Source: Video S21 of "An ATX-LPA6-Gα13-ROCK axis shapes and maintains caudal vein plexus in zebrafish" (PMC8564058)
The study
The authors use mutants, inhibitors and live imaging of zebrafish embryos to test what autotaxin (ATX), an enzyme that makes the blood lipid lysophosphatidic acid (LPA), and its receptors do in the caudal vein plexus, a network of fine vessels in the tail, and how this relates to blood flow.

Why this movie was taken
Wild-type embryos were kept from 24 hpf in BDM (12 mM), a drug known to lower heart rate. At around 34 hpf BDM was removed and DMSO added (vehicle control); the paired movie has the ATX inhibitor ONO-8430506 instead. The movie was taken 2 h after BDM removal. It is a single-panel, transmitted-light view of one whole embryo from the side, head left and tail right, with no fluorescent marker visible. No clock or scale bar is printed; frame interval and scale are not stated.

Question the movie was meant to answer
What are the heartbeat and blood flow like in a vehicle-treated embryo 2 h after BDM is removed?

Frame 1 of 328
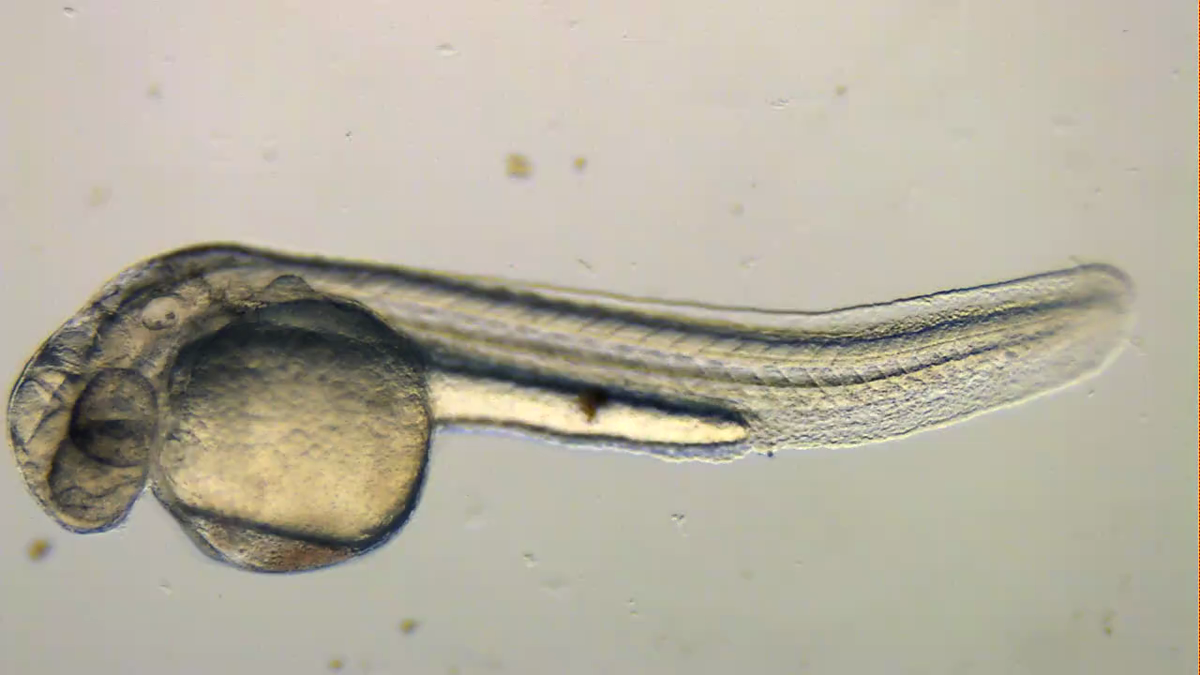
This zebrafish embryo, about 36 hpf by the treatment schedule, has a simple circulatory loop. The tubular heart, between head and yolk, pumps blood into the dorsal aorta. In the tail, blood crosses into the caudal vein plexus, a venous mesh ventral to the aorta behind the yolk extension, then returns through the cardinal veins and over the yolk to the heart's inflow.

BDM inhibits myosin, so it weakens the heartbeat and the flow the plexus feels; its action is generally reversible. The embryo spent about ten hours in BDM from 24 hpf, then 2 h in DMSO. The movie asks whether the heart and flow have recovered with ATX left uninhibited, the baseline for the ONO-8430506 pair.

The embryo looks intact: the eye, ear, segmented trunk muscle and tail fin fold are all formed, and the tissue is clear, without obvious necrosis. A haemoglobin-tinted mass beneath the ventral yolk shows that red cells have collected near the venous inflow, probably because blood pooled there while the heart was slowed, though blood normally crosses the yolk surface at this stage too. One still cannot reveal beating or flow, so whether this pool is moving remains open.

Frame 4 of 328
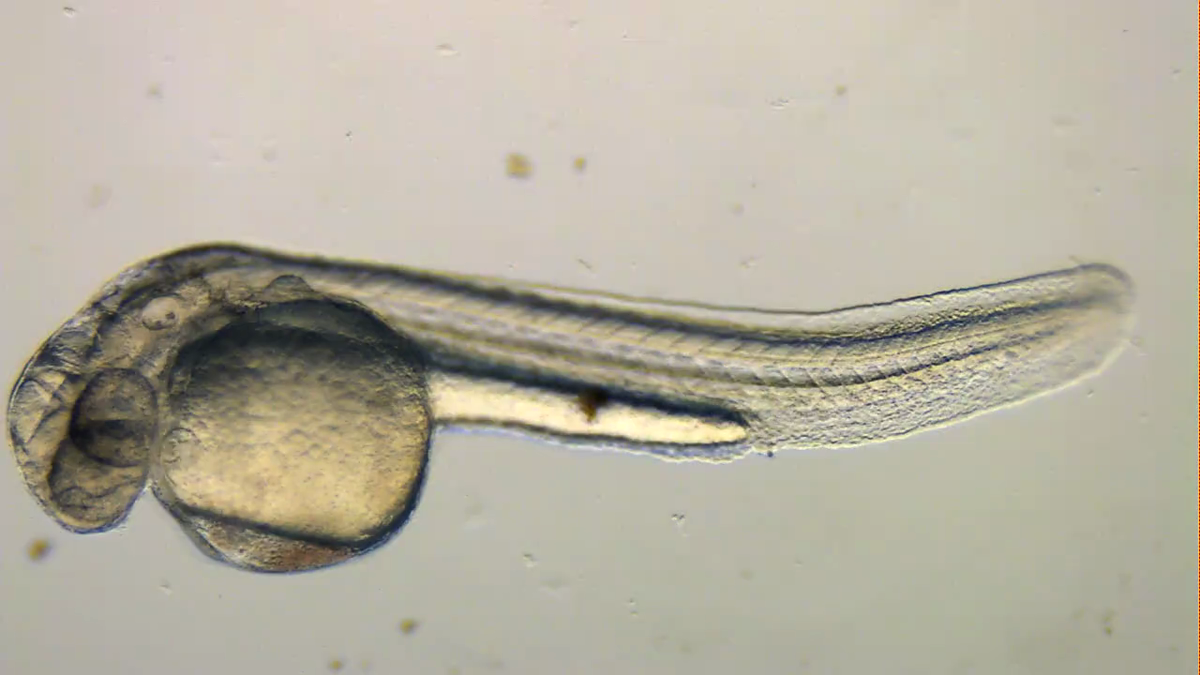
The heart is probably moving: the only clear local change is at the front of the yolk just behind the eye, where the heart tube lies at this age. A rounded, double-contoured outline, faint at first, becomes distinct there within three frames, while the eye, yolk margin and trunk stay still. That argues against a body twitch or drift and fits a chamber wall changing shape as its muscle contracts or relaxes. If so, cardiac myosin is cycling again after BDM washout, as expected for a reversible inhibitor. The outline gets clearer but has not yet reversed, so this is at most part of one beat, and video compression resolving after the first frame could contribute.

The red-cell pool under the yolk keeps its extent and tint, and no cell stream can be followed in the trunk or tail. Heart motion is therefore suggested, but forward flow and rate remain unshown.

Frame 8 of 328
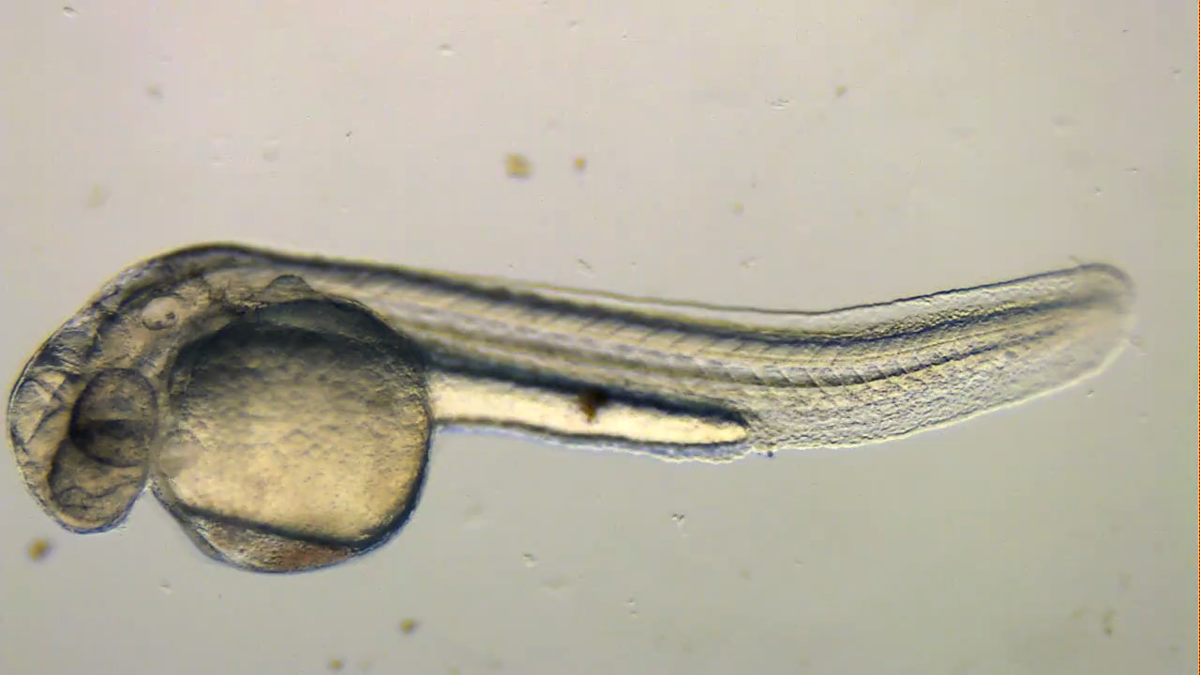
The heart chamber appears to hold a compact shape and then begin to swell, the rhythm expected of a beating tube. Its arched dorsal contour between eye and yolk stays sharp and nearly fixed for several frames; then, within a single frame, a soft, slightly darker bulge spreads over the yolk granules ventral to it, while the eye edge and neighbouring granules stay crisp. This confined change strengthens the case for a heartbeat over body movement or general image softening, and the bulge's soft edge suggests that the wall is moving fast.

The compact hold is probably the emptied chamber, and the bulge the start of filling as myosin lets go of actin and venous blood pushes the wall out. One view cannot exclude that a neighbouring chamber contracts and pushes this one into the light path.

The red-cell pool does not visibly shift, and these few frames are too short to follow a cell in the tail, so effective pumping is still unproven; a rate needs repeated cycles.

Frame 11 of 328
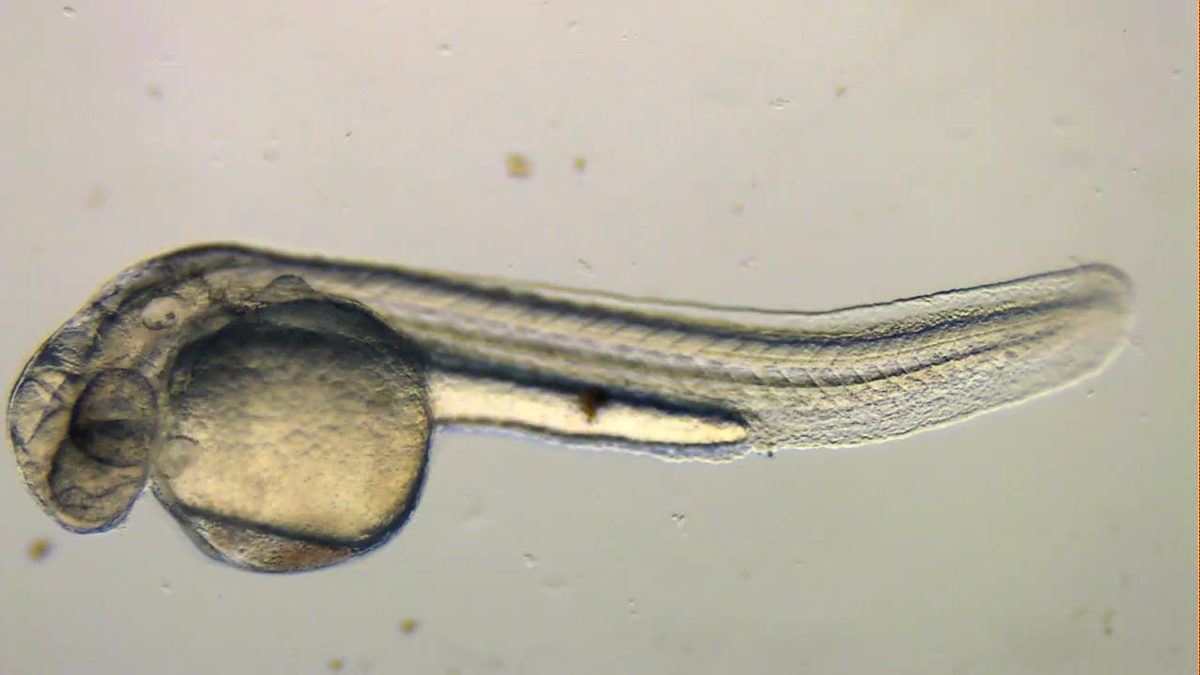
The heart chamber comes to its fullest shape, which adds to the evidence that it is beating. The soft bulge between eye and yolk persists for two frames and then becomes a broad, better defined disc. The dorsal contour returns above it flattened and distinctly more ventral than before, while the eye and yolk remain still, so compression settling or body drift is a poor explanation.

The disc is probably a filled chamber at the end of relaxation, with calcium low and few cross-bridges holding the wall. The downward shift of the contour could also mean that the whole heart swings ventrally as its neighbouring chamber contracts, and this view cannot separate the two. The movement has not yet reversed, so less than one full beat has been seen.

Contractility thus appears present 2 h after BDM washout. The red-cell pool and tail show no movement that can be followed over these frames, so forward flow remains unproven, and a rate still needs further cycles and a known frame interval.

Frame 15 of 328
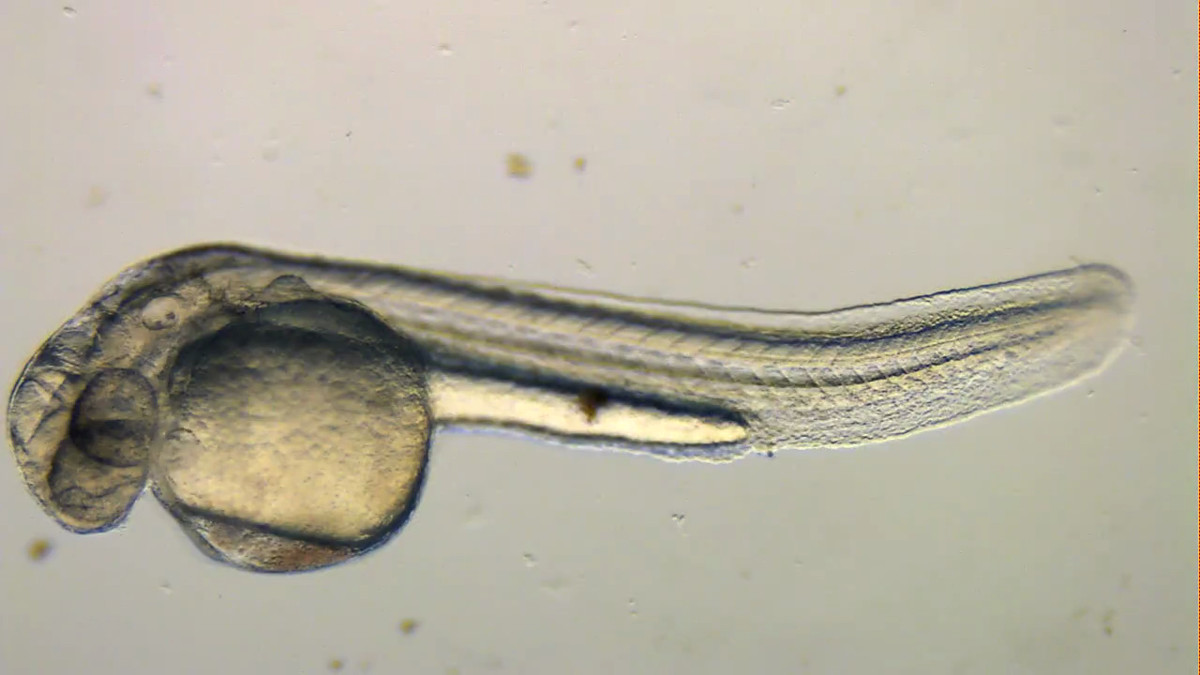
The heart chamber empties and so closes the first complete beat. The broad, pale disc of the previous frames loses its edge, and over the next frames its dorsal contour springs back up into a short, arched line, with a small ring-like outline and yolk granules showing where the disc lay, while the eye and yolk hold still. The compact profile is the one seen at the start, so one beat has taken about 14 frames.

This smaller profile is probably a chamber narrowed by contraction, its myocardial wall drawn inward by myosin pulling on actin and its blood displaced. Rotation out of the focal plane could look similar.

The red-cell pool keeps its extent and tint, and no single cell can be followed in the tail over so few frames, so the wall is moving but its output is still unshown.

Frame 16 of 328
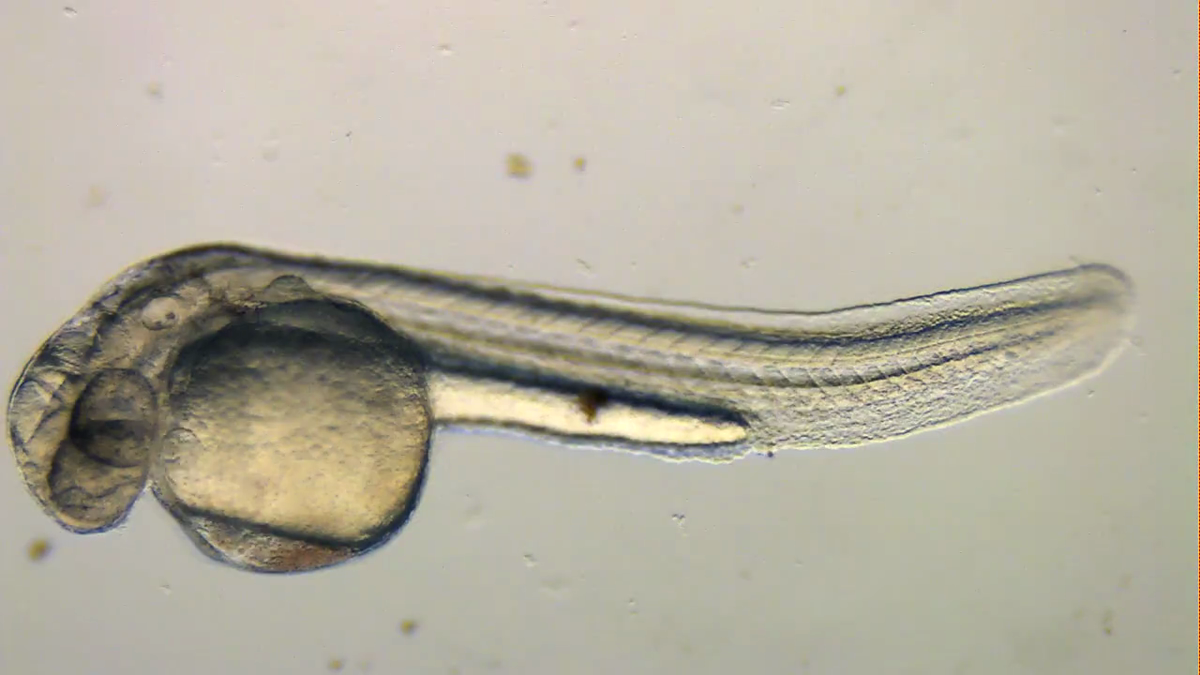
The heart stays in its compact state from one frame to the next: the arched contour beside the yolk edge keeps its place, with only a crisper edge and a paler interior. The same crispening appears across the still trunk, so it is an image refresh and not a refilling of the chamber.

Underneath, cardiomyocytes are probably still short, or just beginning to clear calcium so that myosin can let go of actin. The chamber may be the atrium, which in other embryos of this age lies over the left front of the yolk, the side apparently facing us here.

The red-cell pool near the venous inflow does not visibly shrink or shift, and a single frame step is too short to follow cells in the tail, so output and rate remain unknown.

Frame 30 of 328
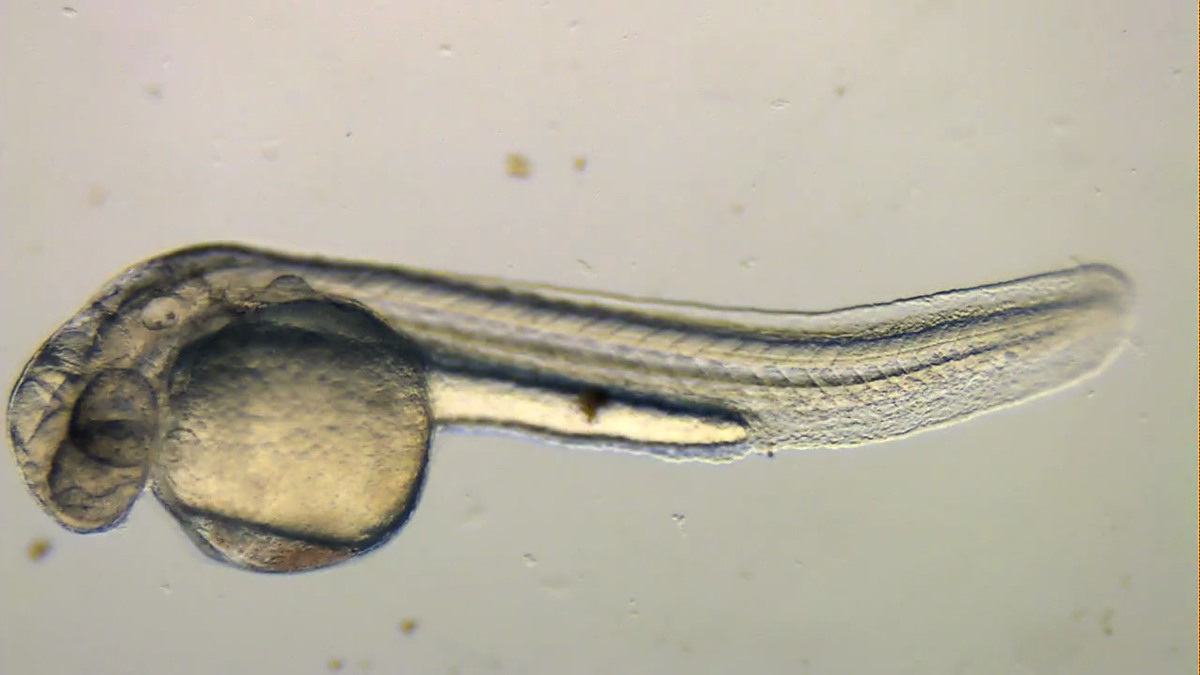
The heart runs through one full beat, so the contraction seen earlier was not a brief burst. The arched outline beside the yolk edge holds at first, a soft disc then swells beneath it and pushes it flatter and more ventral midway through the interval, and within about two frames the disc collapses and the short arc and small ring-like outline return. The eye and yolk surface stay still.

The swelling is probably filling as the wall relaxes, and the quick collapse actomyosin shortening, as in the similar profile earlier. The same shape returning after about 14 frames suggests that pacemaker firing and calcium cycling persist after BDM washout.

Blood is also moving in the tail. Small dark bodies, probably red cells singly or in small clusters, shift headward through the caudal vein plexus during this beat, the direction of venous return. The pump therefore drives at least some blood through the plexus, though only a few cells pass.

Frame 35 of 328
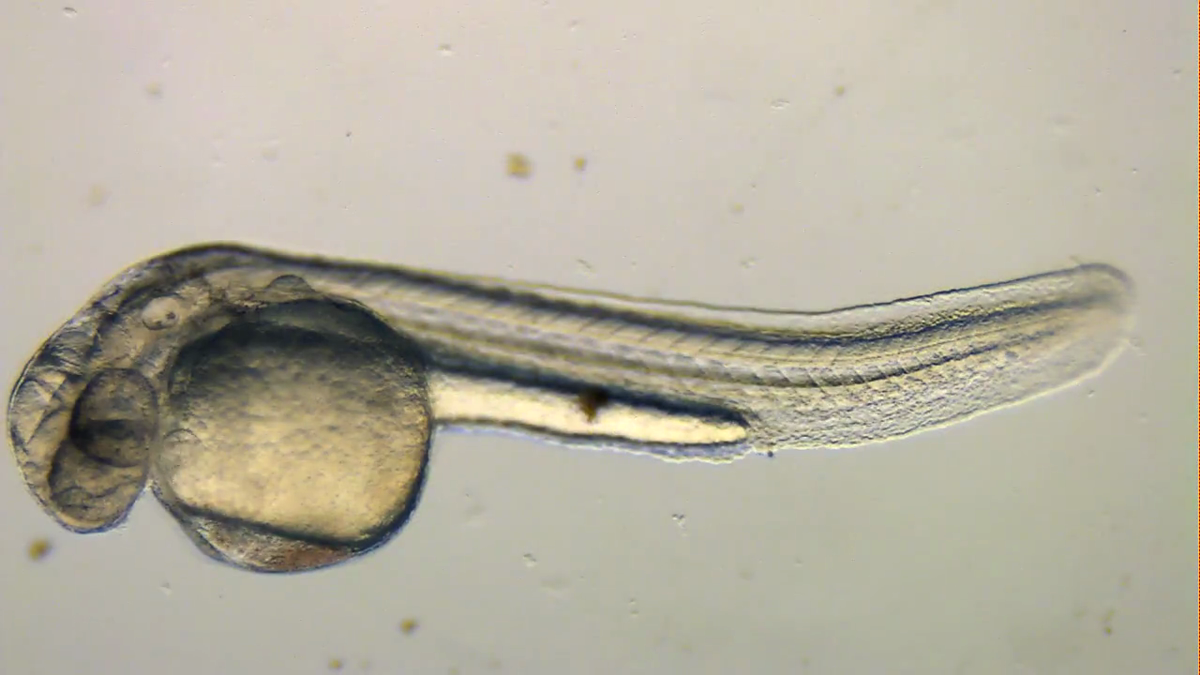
The heart chamber goes from its narrow to its fuller state, probably as the muscle relaxes and venous blood refills it. The short arc at the front of the yolk is held for the first frames, then opens into a broader, rounded outline with a pale interior covering yolk granules that had shown around it. The eye and yolk surface stay still, so the wall itself is moving.

This repeats the narrow-to-wide change seen earlier, which makes a true cycle of shape more likely than a chance shift of focus. The narrow state lasted more than one frame here, so the myocardium may stay shortened briefly before calcium is pumped back into the sarcoplasmic reticulum or out of the cell and cross-bridges let go. A pause between atrial emptying and refilling would look the same.

The red-cell pool near the inflow does not visibly lose cells as the chamber widens. A dark body in the distal plexus seems to stay in place over these frames, so red cells probably advance there in steps with pauses between, and filling is inferred from wall shape alone.

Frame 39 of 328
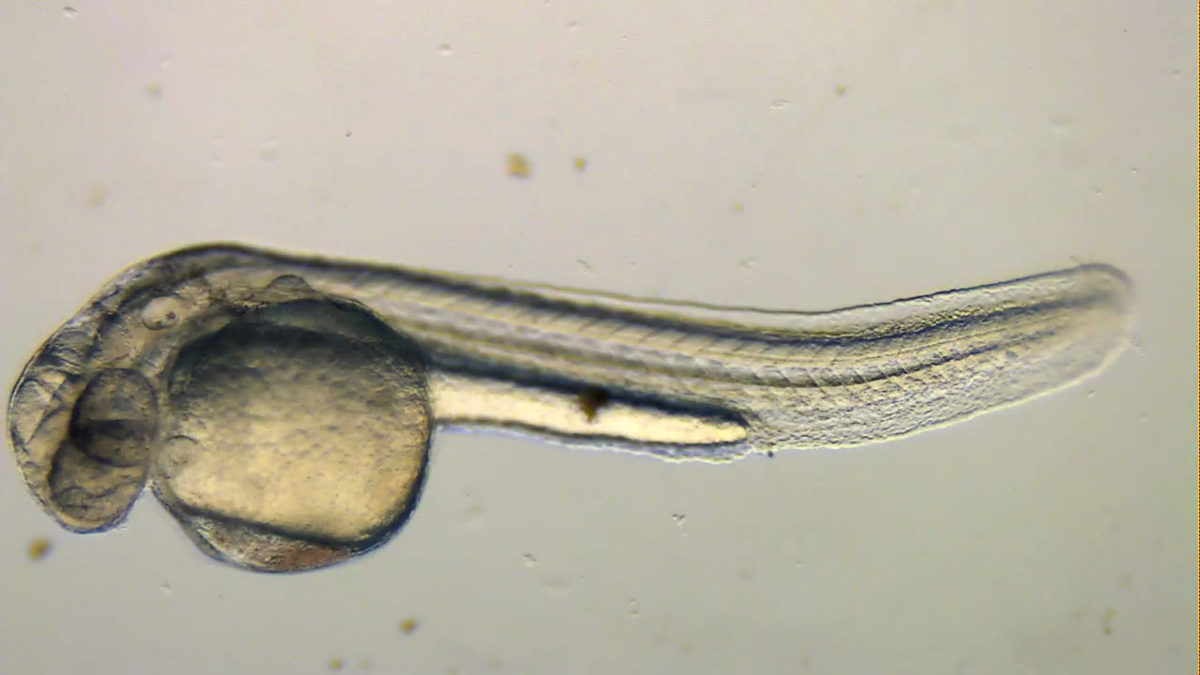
The heart chamber goes from its early widening to its fullest state, probably the end of filling. The arched contour at the front of the yolk holds for about two frames and softens for one; then a broad, slightly darker disc stands beneath it, and the contour itself lies flatter and more ventral. The eye and yolk stay still.

The soft moment is probably the wall being pushed out fast as blood enters while cross-bridges are released. The darker interior fits red cells in the light path. The contour's ventral shift could be the wall moving with the filling chamber, or the whole heart swinging as its neighbour contracts; atrial and ventricular walls may overlap here and the frames cannot separate them.

The red-cell pool shows no clear displacement and no single cell can be followed in the tail over these few frames, so output here is inferred from wall shape only.

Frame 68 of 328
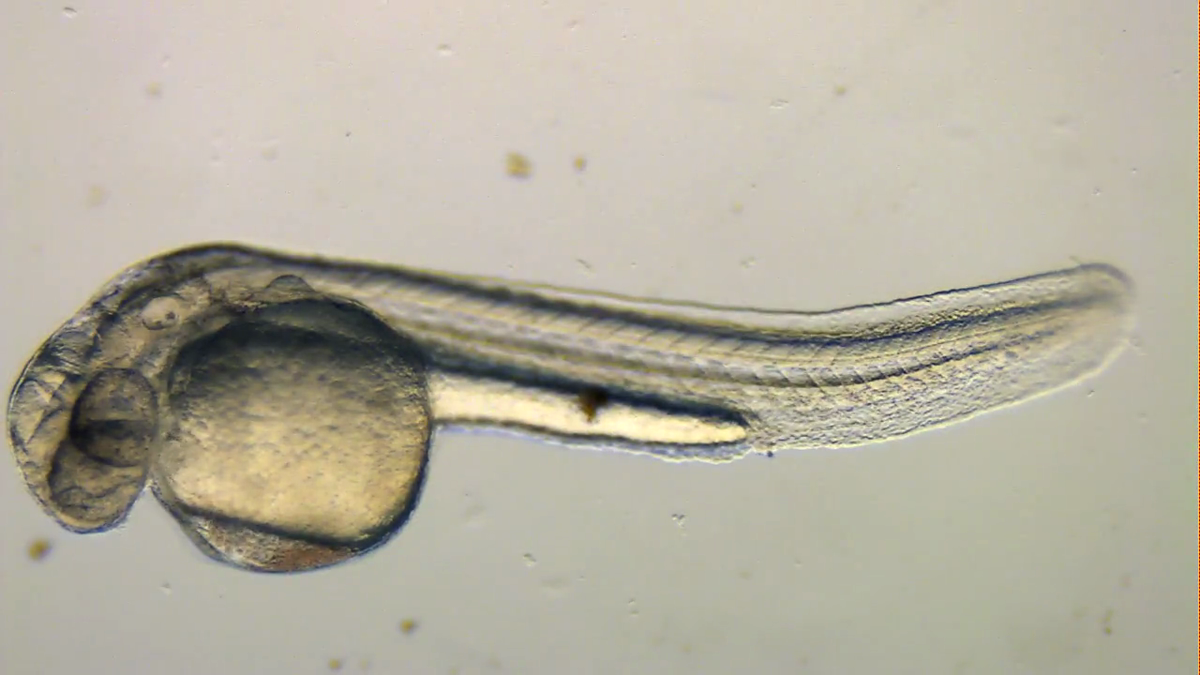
The heart is still beating with no sign of failing. Over the latest 14 frames or so, the outline at the front of the yolk holds as a crisp dome, a disc swells beneath it and pushes it flat, and the disc then loses its edge again at the end. This is a single beat in which the wall comes into sharp focus twice, once compact and once full. The unknown frame interval still rules out a rate in beats per minute.

Such recurrence suggests that pacemaker excitation is still driving calcium release, with myosin no longer strongly held back by BDM.

The flow reaches the tail: late in this stretch dark bodies, probably red cells, run headward along the distal caudal vein plexus and then slow, as expected when each contraction pushes venous blood on. The pericardial region shows no obvious swelling. The red-cell pool keeps its extent and tint; a steady pool could mean near-stagnant blood or balanced inflow and outflow.

